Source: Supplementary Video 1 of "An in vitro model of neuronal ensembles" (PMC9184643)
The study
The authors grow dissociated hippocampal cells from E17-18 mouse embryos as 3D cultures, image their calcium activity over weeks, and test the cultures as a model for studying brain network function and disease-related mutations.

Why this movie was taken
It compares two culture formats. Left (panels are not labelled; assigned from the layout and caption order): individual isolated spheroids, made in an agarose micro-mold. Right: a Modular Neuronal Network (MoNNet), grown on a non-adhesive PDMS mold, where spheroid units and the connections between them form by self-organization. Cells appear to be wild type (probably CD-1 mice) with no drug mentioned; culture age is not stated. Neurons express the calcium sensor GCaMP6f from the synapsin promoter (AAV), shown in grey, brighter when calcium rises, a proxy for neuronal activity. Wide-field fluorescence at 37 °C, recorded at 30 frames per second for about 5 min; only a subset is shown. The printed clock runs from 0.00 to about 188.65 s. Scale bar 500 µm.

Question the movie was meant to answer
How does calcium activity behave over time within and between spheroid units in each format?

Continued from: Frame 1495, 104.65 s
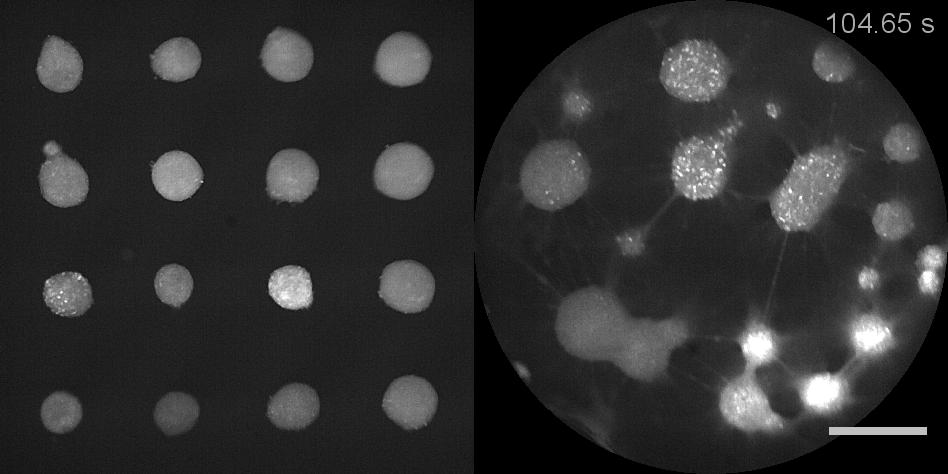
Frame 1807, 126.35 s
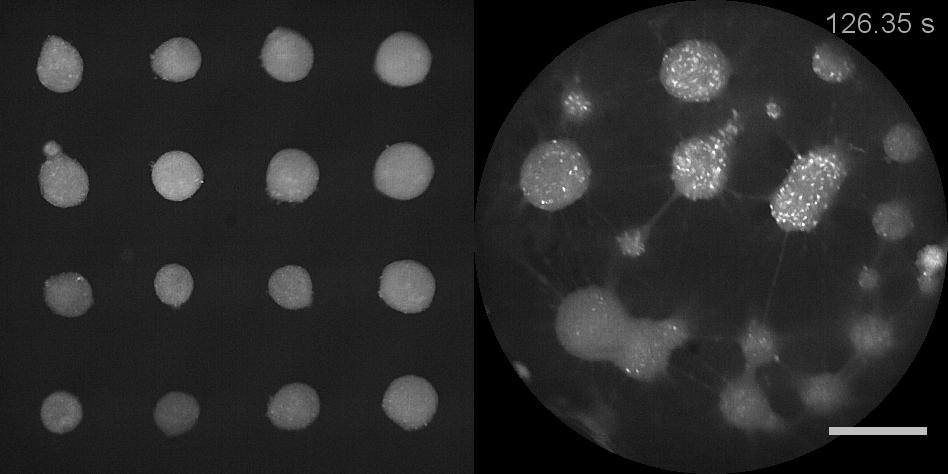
After the four-unit MoNNet group's burst ends, a single right-rim unit fires a full burst almost alone, while asynchronous firing spreads elsewhere. By 108.15 s the group has lost most of its excess signal, leaving a few active cells, as shared firing ends and calcium is cleared. At 113.40 s the upper of the two right-hand units goes from baseline to near the display maximum in one 0.35 s step and fades over about 3 s to a few bright cells. Its lower neighbour and the upper-right unit gain only about 25%, and the group stays quiet, although these units have burst together before. A unit can thus ignite on its own, so joint bursts depend on the neighbours' state as well as on wiring.

The top and central units keep flickering, and the elongated unit's cells become brighter from about 113 s. More neurons light up in the left unit from 112.00 s, and a few now do so even in the fused mass.

Five further isolated spheroids burst, at 107.80, 109.55, 109.90, 119.00 and 124.95 s. Most show little cell-by-cell firing between bursts, unlike the larger MoNNet units, although two cultures cannot establish format as the cause.

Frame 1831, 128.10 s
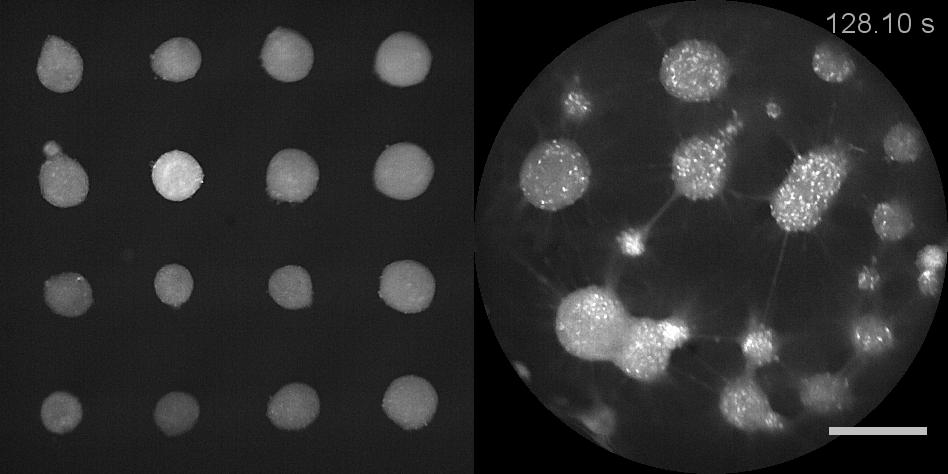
The MoNNet's fused mass fires a full population burst, rising from a few active cells at 126.70 s to near the display maximum throughout by 127.05 s. Recurrent excitation probably recruited most of its neurons. About 90 s without a strong burst may have left its synapses rested.

The burst reaches most of the network in graded form. The small relay unit and the two units of the four-unit group nearest the mass more than double, while the group's farther units and the lower right-rim units gain about 50-90%. The elongated unit gains about 30% and the left unit about 20%, well below their full bursts, and the top and central units hardly respond; dense firing may keep their synapses depressed. This gradient suggests drive through the strands from the mass, though the order within 0.35 s is unresolved and scattered light adds to the nearest units. The module can therefore be recruited unevenly.

By 128.10 s the mass has lost about half of its excess signal, revealing individual bright cells, as shared firing ends and calcium is cleared. Its tip toward the group stays brightest, perhaps through longer firing.

One interior isolated spheroid bursts alone, near its peak by 127.75 s.

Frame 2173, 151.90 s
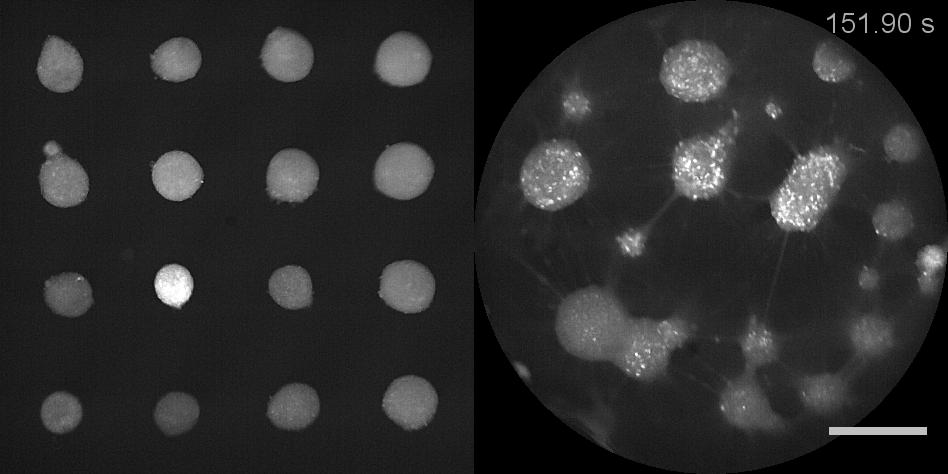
The fused mass re-fires once more and then its two lobes diverge, so a body that bursts together can still contain separately regulated circuits. At 129.50 s both lobes rise again at about half the previous size, with the four-unit group and several rim units, another pair of bursts about 2.4 s apart. Most excess signal is gone by 131.95 s as calcium is cleared. The larger lobe then stays near baseline, while the smaller lobe holds about four times as many active spots per area by 148-152 s. Local connectivity, inhibition or intrinsic excitability may differ between lobes.

The left unit's scattered active cells become a dense flickering population by 144.20 s, joining the top, central and elongated units, and the relay unit stays raised for over 20 s. The mass's bursts therefore did not stop this state. A small rise of about 5-15% at 144.20 s is shared by all units. The four-unit group otherwise quietens to a few active cells, including a lasting bright one in its lower-left unit, either firing repeatedly or calcium-loaded.

Ten isolated spheroids burst, including two neighbouring pairs that nearly coincide at 133.00 s and 141 s. Members of each pair fire apart at most other times, so chance overlap remains the simplest reading.

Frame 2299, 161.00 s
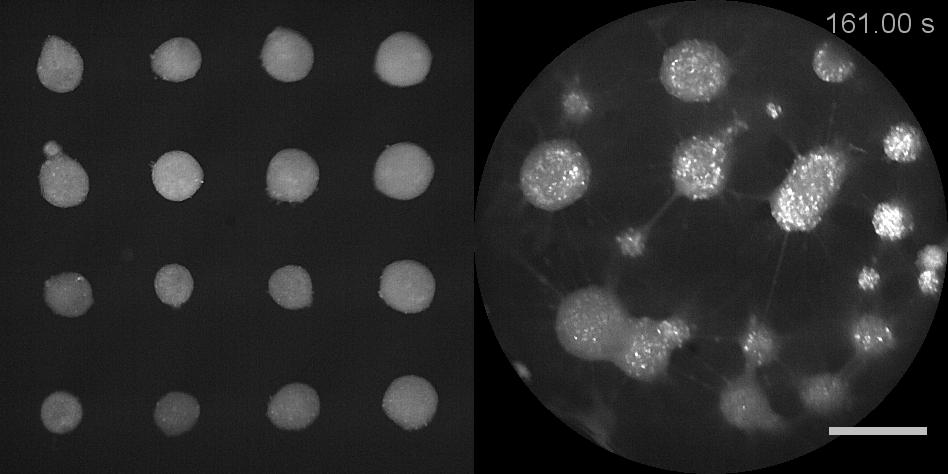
A chain of small units along the MoNNet's right rim has fired together while the larger units continue firing asynchronously. Weak shared rises of roughly 5-20% in most units at 152.25 and 157.15 s come first; at 157.15 s the upper right-hand unit gains about 50%, an incomplete burst. At 159.60 s the two right-hand units, the tiny unit below them and the lower rim-pair unit double or more in one 0.35 s step, the group's right unit gains about 80%, its lower-right unit about 40% and the upper-right unit about 25%. They peak by 159.95 s and are already fading at 161.00 s. The upper right-hand unit may have ignited the rest, but the order is unresolved. The elongated unit keeps flickering without a clear burst, so its right-hand partners can burst without it. Dense firing may have depressed its synapses, yet could still supply drive.

Among isolated spheroids, the interior burst fades by 155.05 s, as a distant corner one and the spheroid below fire within a second of each other; another corner follows at 156.80 s. The lower one loses most diffuse signal within about 3 s, while a few neurons stay bright longer, through prolonged firing or slower calcium clearance. The staggered timing again fits independent rhythms.

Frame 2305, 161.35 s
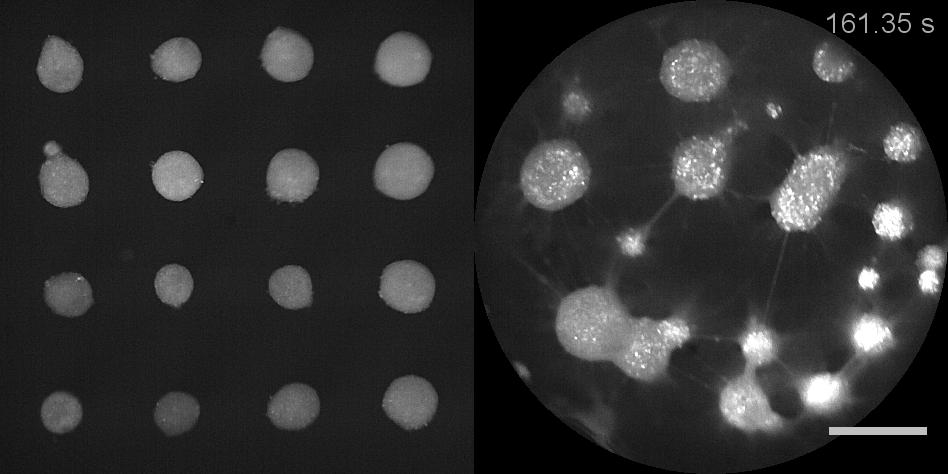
A second burst, about 1.8 s after the right-rim one, now takes in the MoNNet's four-unit group. The rim chain was fading at 161.00 s, when the group held mostly scattered active cells. By 161.35 s the tiny unit above the group and the group's right and lower-right units are near the display maximum, the two left units have about doubled, and the lower right-hand and lower rim units rise again; only the upper right-hand unit keeps fading. This repeats the pairing near 57-60 s, when a rim burst was followed by one that included the group. The first burst may have primed the group, but conduction alone would take far less than a second, so this is probably a fresh ignition rather than a slow wave. A shared unseen input could produce it too.

Both lobes of the fused mass and the small relay unit gain about 30-40%, so drive reaches them without full ignition. The left and elongated units gain under 10% and the top and central units hardly change, so their asynchronous firing still resists recruitment.

The isolated spheroids hold steady.

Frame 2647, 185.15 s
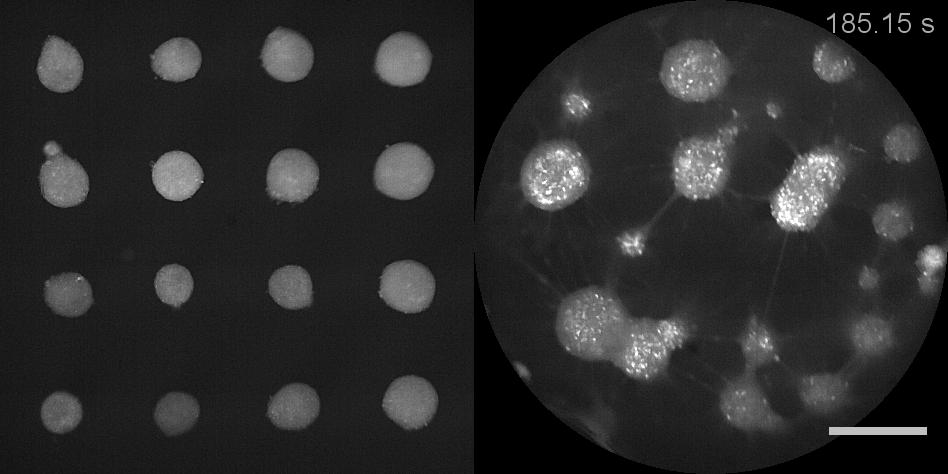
A further MoNNet burst follows at 164.15 s, now centred on the fused mass and the four-unit group, before the network returns to asynchronous firing. Both lobes of the mass gain about 40-60%, the group's left units rise again, the relay unit joins and the left unit gains about 10%, while the right-rim units mostly keep fading. The centre of bursting has thus moved from rim to group to mass over about 5 s, in separate ignitions. These units lose most of their diffuse signal by about 173 s.

The larger lobe does not return to its earlier quiet: it now holds about three times as many active spots as at 148-152 s, so the difference between lobes narrows. The left and elongated units also strengthen, the latter most densely at its end nearest the group. The group stays quiet despite their visible strand, so even intense unsynchronized firing need not ignite a target, perhaps because its input is dispersed or the group is still depressed.

Ten isolated spheroids burst. Two in one row peak near 173 s while the one between stays steady, but four in the upper rows follow one another between 179.55 and 180.60 s. Such clusters could arise by chance among frequent bursts, although weak coupling cannot be excluded.

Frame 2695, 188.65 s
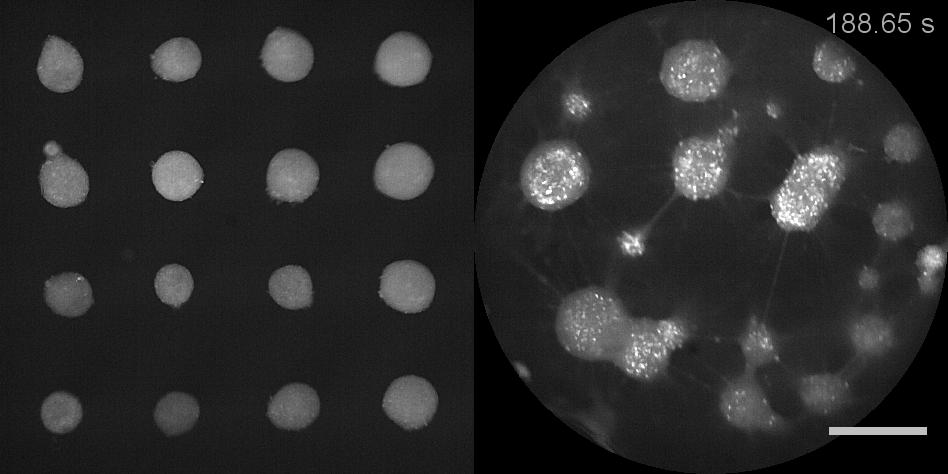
The MoNNet ends the recording in sustained asynchronous firing, with no population burst. Bright cells persist in the left, top, central, elongated and relay units and in both lobes of the fused mass. Activity in the central and relay units strengthens slightly, while the smaller lobe and the upper-left unit of the four-unit group ease slightly. The tissue between active cells does not rise together beyond a flicker of under 10% in the four-unit group. Inhibition, depressed synapses or dispersed spike timing probably still prevent recruitment.

The isolated spheroids hold steady, as expected in a short gap between their brief, staggered bursts.

Over the whole movie, isolated spheroids mostly burst as single units on their own schedules, some at nearly fixed intervals. MoNNet units combine local asynchronous firing with selective shared bursts, and weak simultaneous rises touch almost all units at times, consistent with widespread but variable coupling through their neurites. One culture of each format, without cutting strands or blocking synapses, cannot prove that wiring causes this difference.

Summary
Both cultures are reaggregated hippocampal circuits in which recurrent excitation can recruit many neurons into a shared calcium burst. Inhibition, synaptic depression and slow potassium currents probably end each burst, and GCaMP6f then dims as calcium is cleared. Isolated spheroids burst mostly one at a time, for about 2 s at half height, while their neighbours hold steady. Several repeat at nearly fixed intervals; one corner spheroid fires about every 24 s throughout.

The MoNNet repeatedly recruits subsets of units. A four-unit group fires at 0.35, 25.20 and 104.65 s, and the elongated unit with right-rim partners at 14.00 s. Bursts often come in close succession with changing members: mass and group at 27.65 s, then nearly all units at 29.40 s; the right side at 57.40 s, then with the group at 59.85 s; the mass at 127.05 and 129.50 s; rim, group and mass at 159.60, 161.35 and 164.15 s. One right-rim unit bursts almost alone at 113.40 s.

Sparse firing increases after the 29 s burst. From about 75 s the top, central and elongated units flicker persistently, joined by the left unit by 144 s and both lobes of the fused mass later, and this persists at 188.65 s even as other units still burst.

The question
The movie answers this largely. Within isolated spheroids, activity is a brief, near-uniform rise. Between them, timing is mostly independent: 66 bursts show no excess of overlaps within 2 s over shuffled timing, and only a borderline excess of near-coincidences within 0.35 s (14 pairs against about 8 expected). MoNNet units show both whole-unit bursts and cell-by-cell firing (83.65, 188.65 s). Between units, full bursts are shared selectively (0.70, 104.65 s), yet weak rises of about 5-30% appear in nearly all units within one 0.35 s step (24.85, 84.00, 104.30 s), so coupling seems widespread and ignition local.

Sampling at 0.35 s hides who leads, and the display saturates in the strongest bursts. One culture per format and no cut strands or blocked synapses mean that neither the route of coupling nor an effect of format is proven. In axon-linked human organoids, bursts likewise occur both with delays and almost together [PMC11006899].

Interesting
1. Large MoNNet units shift from quiet with occasional bursts to lasting asynchronous firing (compare 0.00, 83.65 and 188.65 s). I am confident of the shift, not its cause. In another recording of what looks like the same culture, such firing fades within about 15 s, which argues against a one-way change such as lasting light damage. In the study's bicuculline movie, another MoNNet goes from loosely related units to network-wide bursts about every 6 s (mean correlation between units 0.43 before, 0.86 after), while a control MoNNet hardly changes. GABA-A inhibition therefore probably helps keep units from firing together. Imaging this transition at varied light doses and low bicuculline doses would test both ideas.

2. Weak shared drive reaches almost all units, but only some ignite, and the set changes from burst to burst. Synaptic recovery, inhibition or recent firing may set each unit's threshold. I am fairly sure of the pattern. Full-rate imaging, optogenetic pulses to one unit at varied times after its last burst, then cutting a strand, would test this.

3. The fused mass bursts as one body at 127.05 s, but its smaller lobe is far more active by 151.90 s; after the 164.15 s burst the larger lobe catches up in part. Merged spheroids may retain separate local circuits that shared bursts can reset. I am fairly sure of the difference, but expression, depth or cell composition could contribute. Inhibitory-neuron staining and targeted lobe stimulation would test it.

